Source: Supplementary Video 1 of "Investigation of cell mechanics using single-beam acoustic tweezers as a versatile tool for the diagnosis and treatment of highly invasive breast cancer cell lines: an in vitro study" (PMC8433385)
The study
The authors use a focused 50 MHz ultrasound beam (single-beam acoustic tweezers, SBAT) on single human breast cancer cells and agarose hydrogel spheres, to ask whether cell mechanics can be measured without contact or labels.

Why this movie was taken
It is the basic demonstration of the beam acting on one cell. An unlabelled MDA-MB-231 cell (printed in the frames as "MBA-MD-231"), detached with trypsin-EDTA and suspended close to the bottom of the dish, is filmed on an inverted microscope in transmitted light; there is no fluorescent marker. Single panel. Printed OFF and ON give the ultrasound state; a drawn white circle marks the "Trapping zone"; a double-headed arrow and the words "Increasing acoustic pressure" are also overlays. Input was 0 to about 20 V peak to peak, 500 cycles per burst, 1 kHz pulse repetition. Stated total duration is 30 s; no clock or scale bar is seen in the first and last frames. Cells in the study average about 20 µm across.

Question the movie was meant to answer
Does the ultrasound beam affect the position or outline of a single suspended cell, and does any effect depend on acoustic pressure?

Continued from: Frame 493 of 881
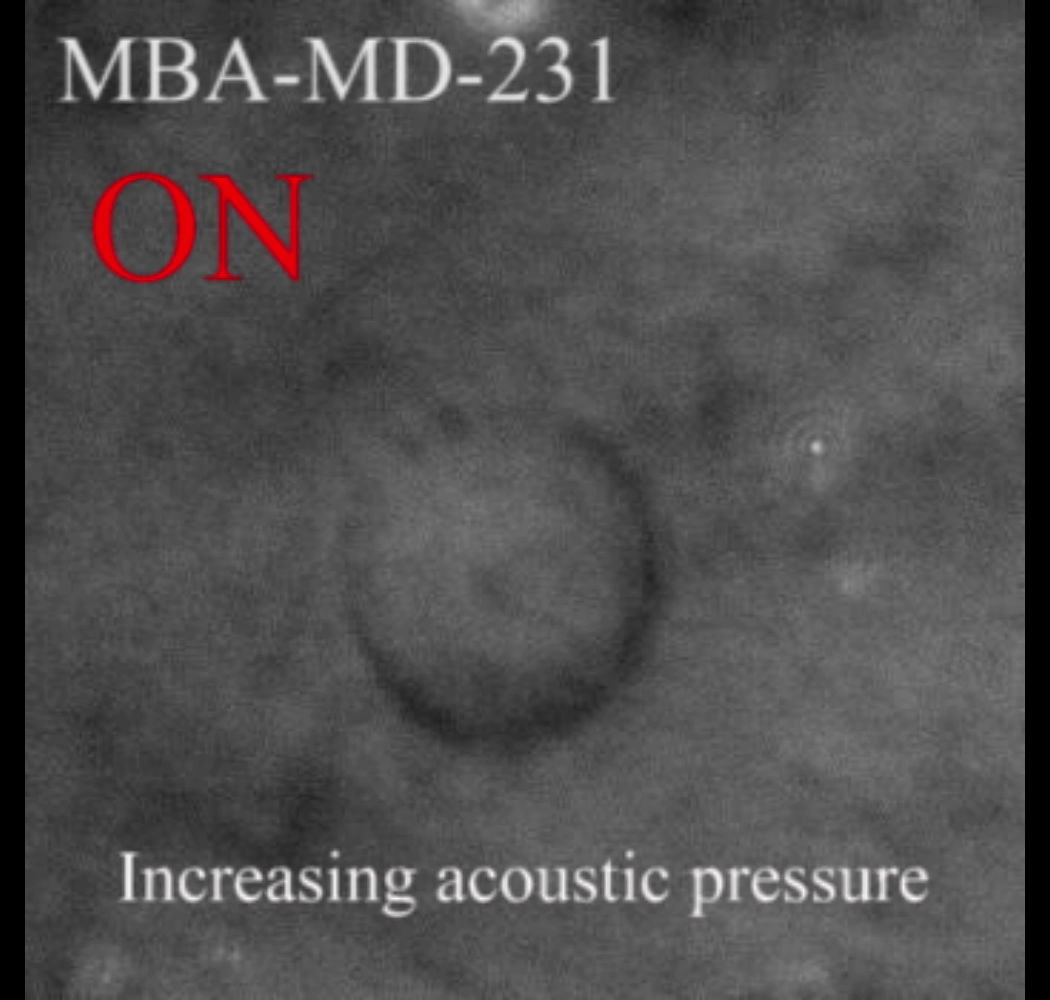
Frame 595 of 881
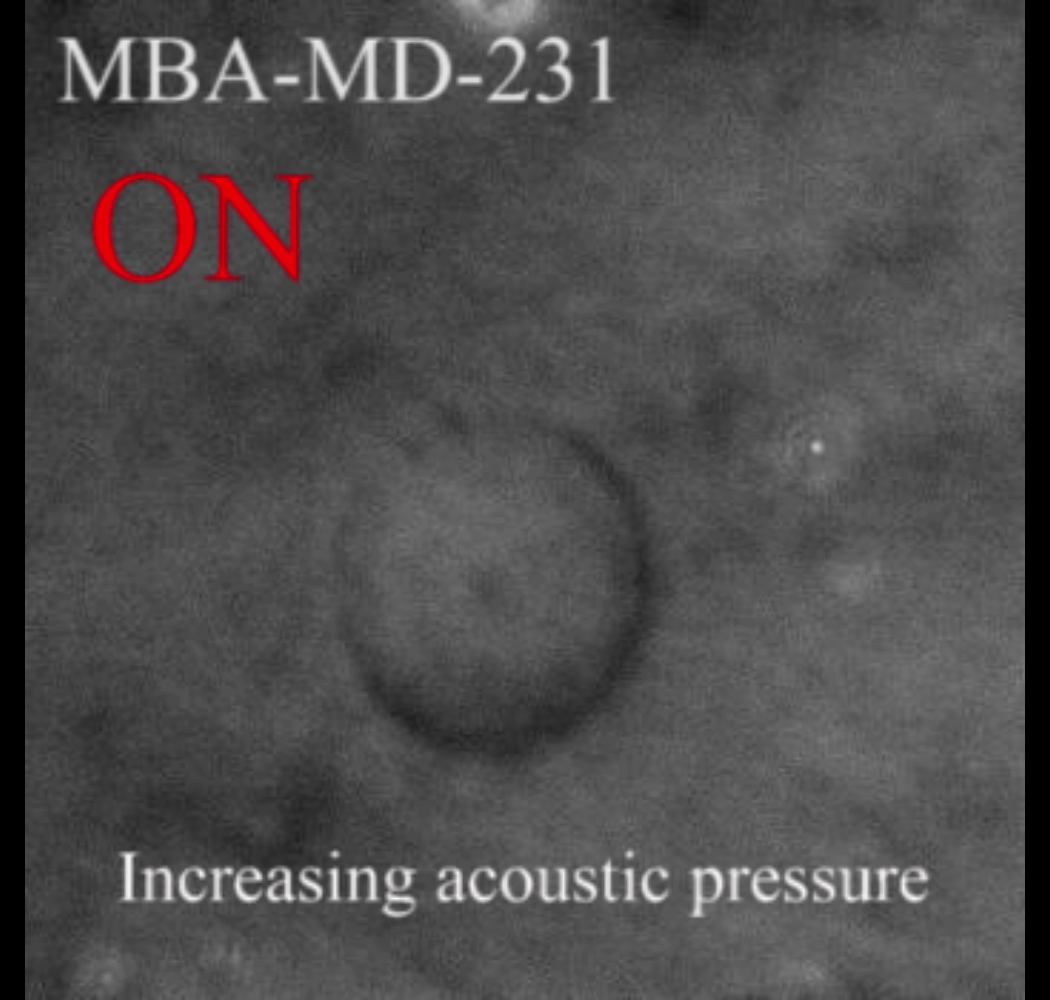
The trapped cell drifts slightly further toward the speck for most of a second, is held there for about two seconds, and then starts back the way it came. At its furthest it has been carried about 7% of its diameter, near 1.3 µm for a 20 µm cell. Within the last 0.4 s its lower and lower-left margins move outward again while its right and upper-right margins move inward, a shift of nearly 4% of the diameter, or about 0.7 µm. The opposite margins stay the same distance apart to about 1%, so this is displacement rather than spreading or squeezing.

Diffusion would typically move such a cell only a fraction of that distance in this time, and less than half a piconewton would overcome free-fluid drag, more near the dish. A step in drive that shifts the trap's balance is therefore plausible, as are streaming or a small movement of the transducer.

Carriage out and back with the outline unchanged fits a cell whose cortex resists the load, not one that is creeping viscously. No blebs appear; flattening along the beam axis would be hard to see from this view.

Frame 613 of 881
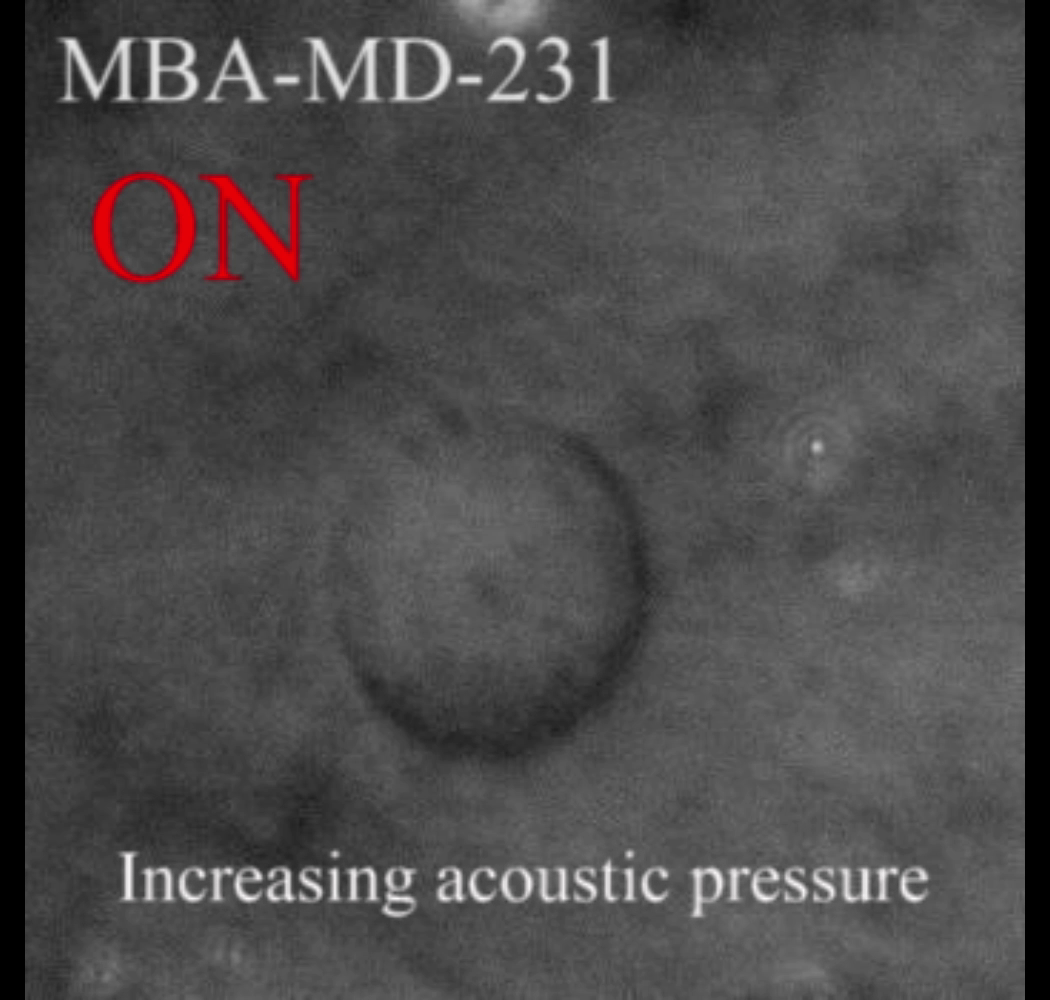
The trapped cell is still being carried back, more slowly, and has not quite settled. Over about 0.6 s its left and lower-left margins move outward and its right and upper-right margins move inward together, by about 1–1.5% of the diameter, or 0.3 µm for a 20 µm cell. Every traceable edge agrees with one small displacement in the same direction as the step just before it, so this is carriage rather than flicker. Because a cell in watery medium stops as soon as the net force on it vanishes, this slowing suggests the sideways forces are coming back into balance near its earlier position in the trap.

The outline keeps its shape, with no sign of ongoing creep in which cortex and cytoplasm would keep yielding under load, but 0.6 s is too short to rule out slow creep. The cortex probably still carries the load, since the traceable margin stays smooth without visible blebs. The slightly sharper lower rim more likely reflects a small change in height or focus than remodelling. The label alone does not show whether pressure actually rose during this interval.

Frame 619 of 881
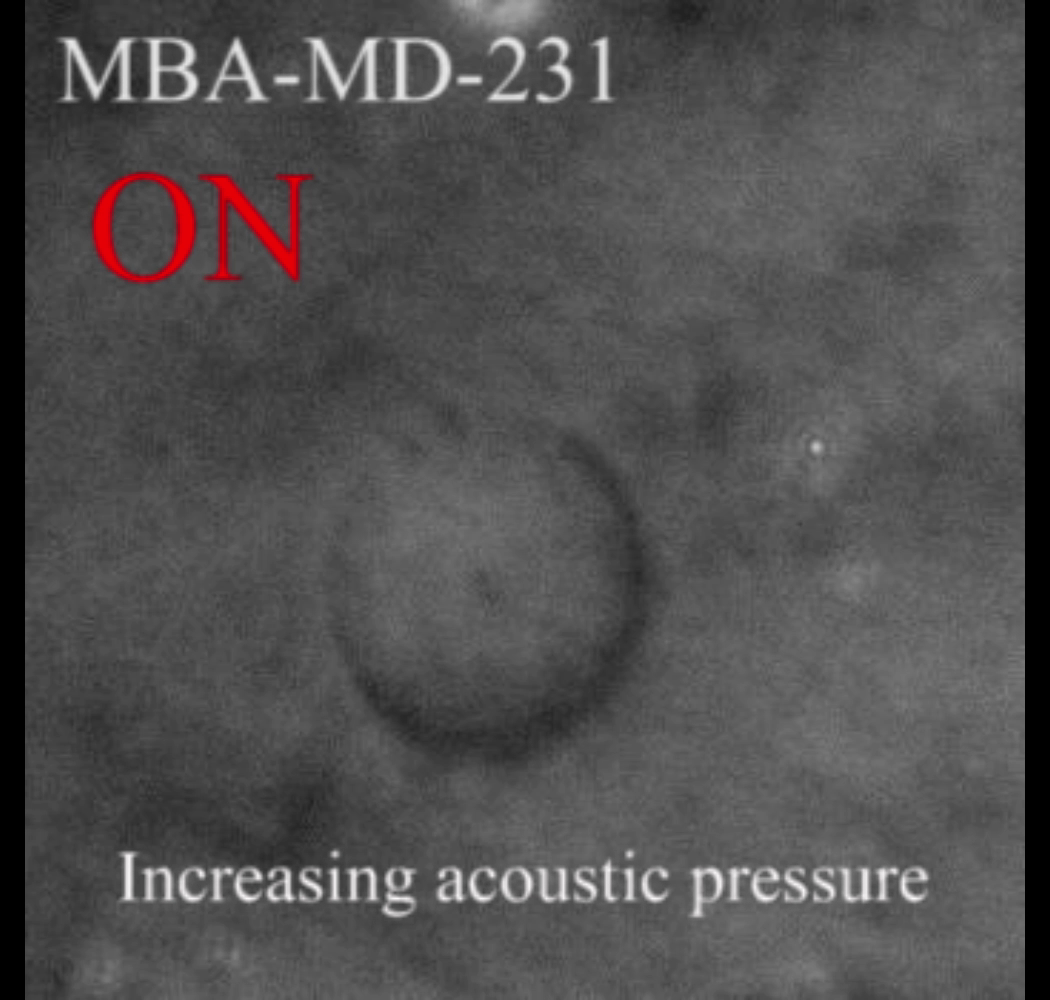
The trapped cell is carried a little further back toward its earlier place, without widening. Over this roughly 0.2 s its left margin moves outward and its right and upper-right margins move inward, each by about 1% of the diameter or less, around 0.2 µm for a 20 µm cell. Opposite edges moving the same way means displacement; if axial force were pressing the cell flatter and stretching its cortex across the beam, both would have moved outward. The distance between them changes by less than 1%, which is within the flicker of the edge.

The step continues the slow return already under way, so it needs no new force beyond the small imbalance that was moving the cell before. The field brightens slightly at this moment and the right rim looks softer, which could be mistaken for broadening of the cell. The traceable edge still shows no distinct bleb, so the cortex probably remains intact under the load.

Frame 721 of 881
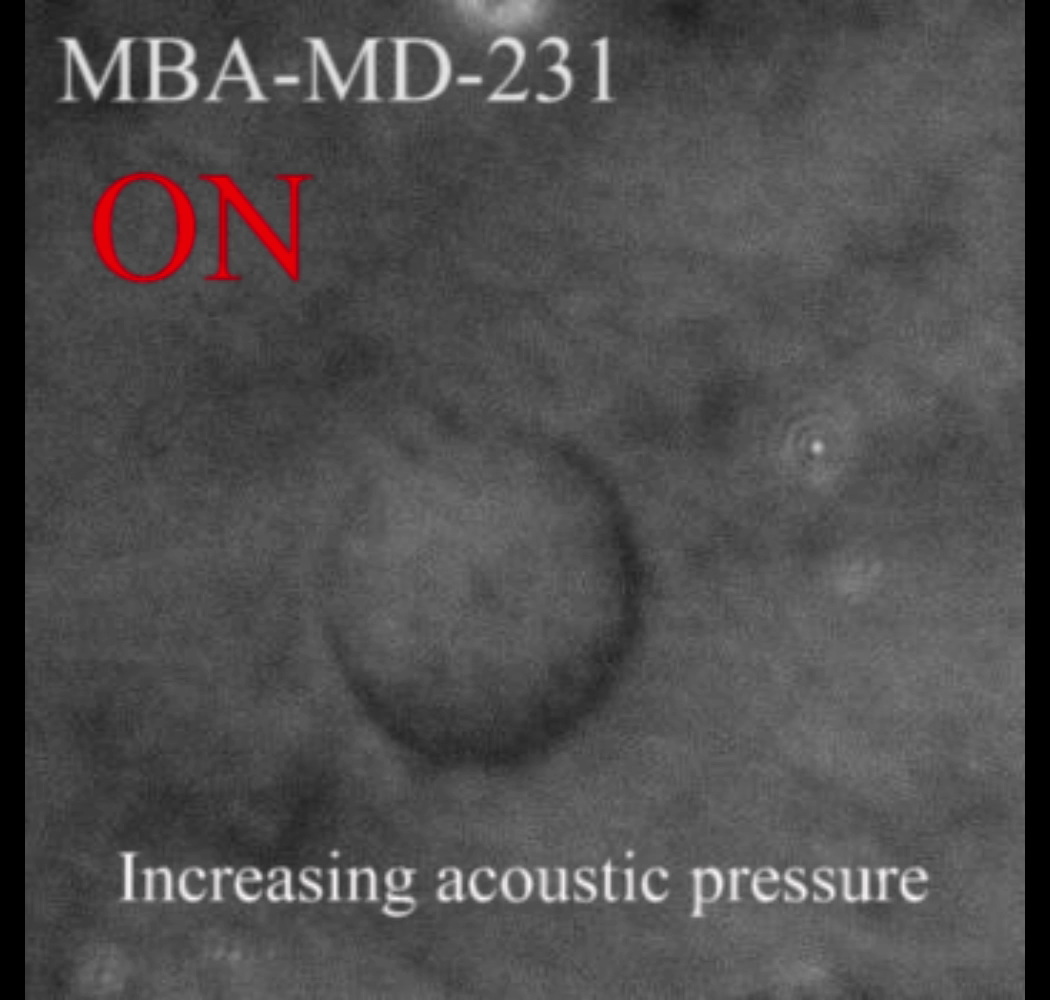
The trapped cell shifts slightly as a whole, without stretching, over about 3.4 s under the pressure-increase label. Its left and lower margins move outward while its right and upper-right margins move inward, each by roughly 2–3% of the diameter, or about half a micrometre for a 20 µm cell. The speck stays put. The distance between left and right margins changes by less than 1%, so the cell is still being carried rather than spread.

A free cell this size could diffuse nearly this far in that time, so the drift need not mean a stronger force, though a small change in the trap's balance or streaming could also produce it.

The lower shadow thickens inward while the outline stays rounded. That could reflect a change in cell height, tilt or focus, and is not evidence of cortical thickening. With no distinct bleb visible, the cortex is probably still carrying the load. Flattening along the beam axis remains untested.

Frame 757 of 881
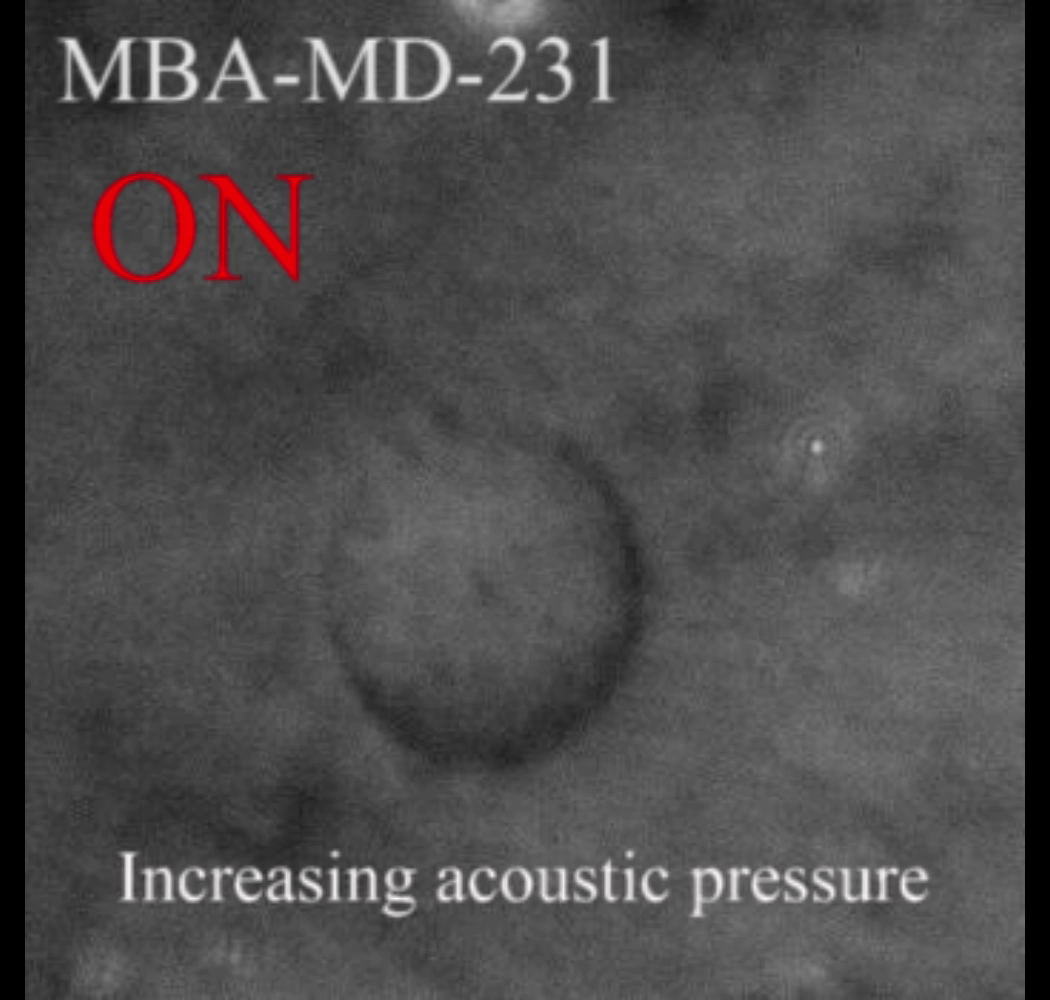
The cell remains held in the trap with its outline essentially unchanged over about 1.2 s. Its traceable lower and right margins move by only about 1% of the diameter, close to the flicker between neighbouring images, so neither a new shift nor stretching can be claimed. For a 20 µm cell that is about 0.2 µm, roughly what free diffusion alone could produce in this time, so this steadiness reveals little about how stiff the trap is.

About 14 s have now passed in the film since the cell lengthened, and its shape has stayed the same to within about 2% while it was carried about. In other work, suspended cells under enough stress creep measurably within seconds as the cortex and cytoplasm yield. The absence of accumulating change suggests that any strain was largely elastic and is now balanced by cortical tension, or that the cell turned rather than stretched. Without a pressure reading, the steady outline cannot be turned into a stiffness, and flattening along the beam remains possible.

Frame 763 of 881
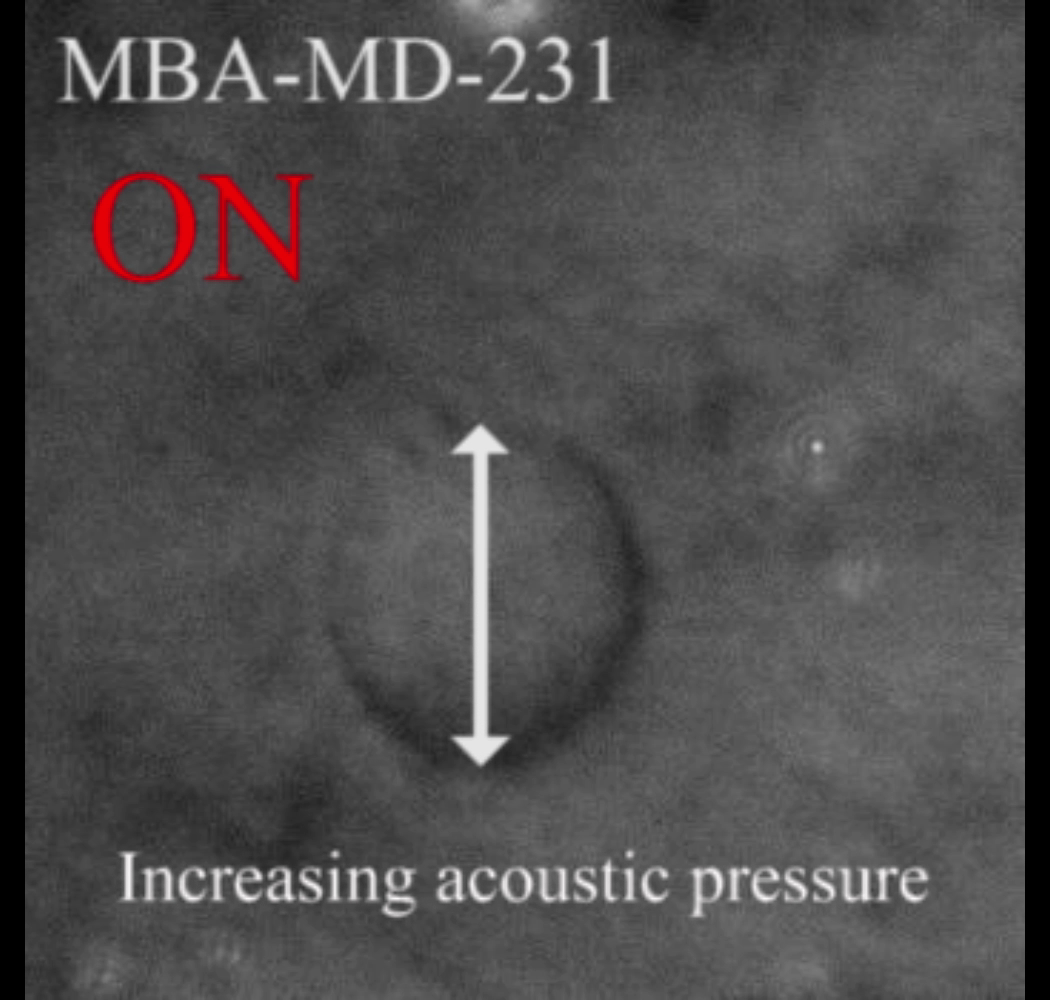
The trapped cell does not visibly move or reshape over this 0.2 s. Its right and lower-left margins stay in place to within the usual flicker, and the slight fading of the rim leaves the boundary where it was, so it more likely reflects focus than a change in the cortex. An elastic cortex could respond to a sudden step in force within this time, so either no large step occurred or the resulting stretch was too small to see.

The newly drawn arrow marks the authors' measurement of the cell, not a response at this moment. It is about 12% longer than their first arrow and starts from the same upper level, so they are reporting a lengthened cell. The lengthening I saw happened earlier, soon after the pressure label appeared, and amounted to roughly 5%; the rest of the difference in arrow length includes the lower margin's later shift as the whole cell was carried. One tip sits on the upper edge, which is too faint to trace, so the full 12% is not confirmed here. The visible rim still shows no distinct bleb.

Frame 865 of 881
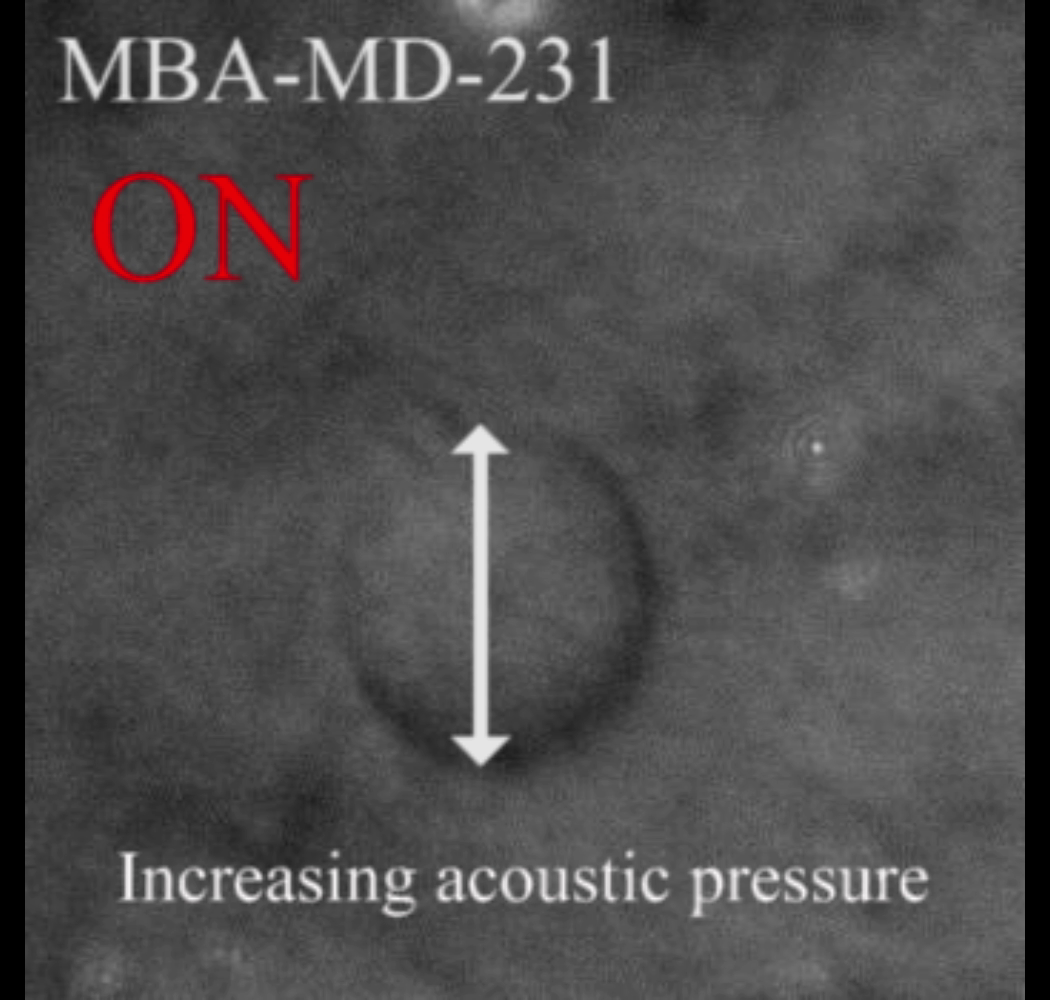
The trapped cell keeps its rounded shape for most of these roughly 3.4 s, then is carried sideways, toward the speck's side of the trap, mostly in the last 0.6 s or so. Its left and right margins move the same way by about 3–4% of the diameter over the whole interval, or 0.6–0.8 µm for a 20 µm cell, while the speck stays put and the lower margin, partly covered by the arrow, shifts less. The late step alone is about 0.5 µm; diffusion would typically give under 0.2 µm in that time, yet a fraction of a piconewton would overcome free-fluid drag, so a small change in the trap's balance or streaming is probably enough.

The cell's width changes by no more than the uncertainty of its faint left edge, so further stretching is not shown. The drawn arrow stays fixed as the cell moves beneath it, so its length cannot report deformation over this interval. The cortex shows no visible bleb or collapse. The cell therefore keeps the slightly lengthened shape it took early in the pressure increase, and its later responses are changes of position.

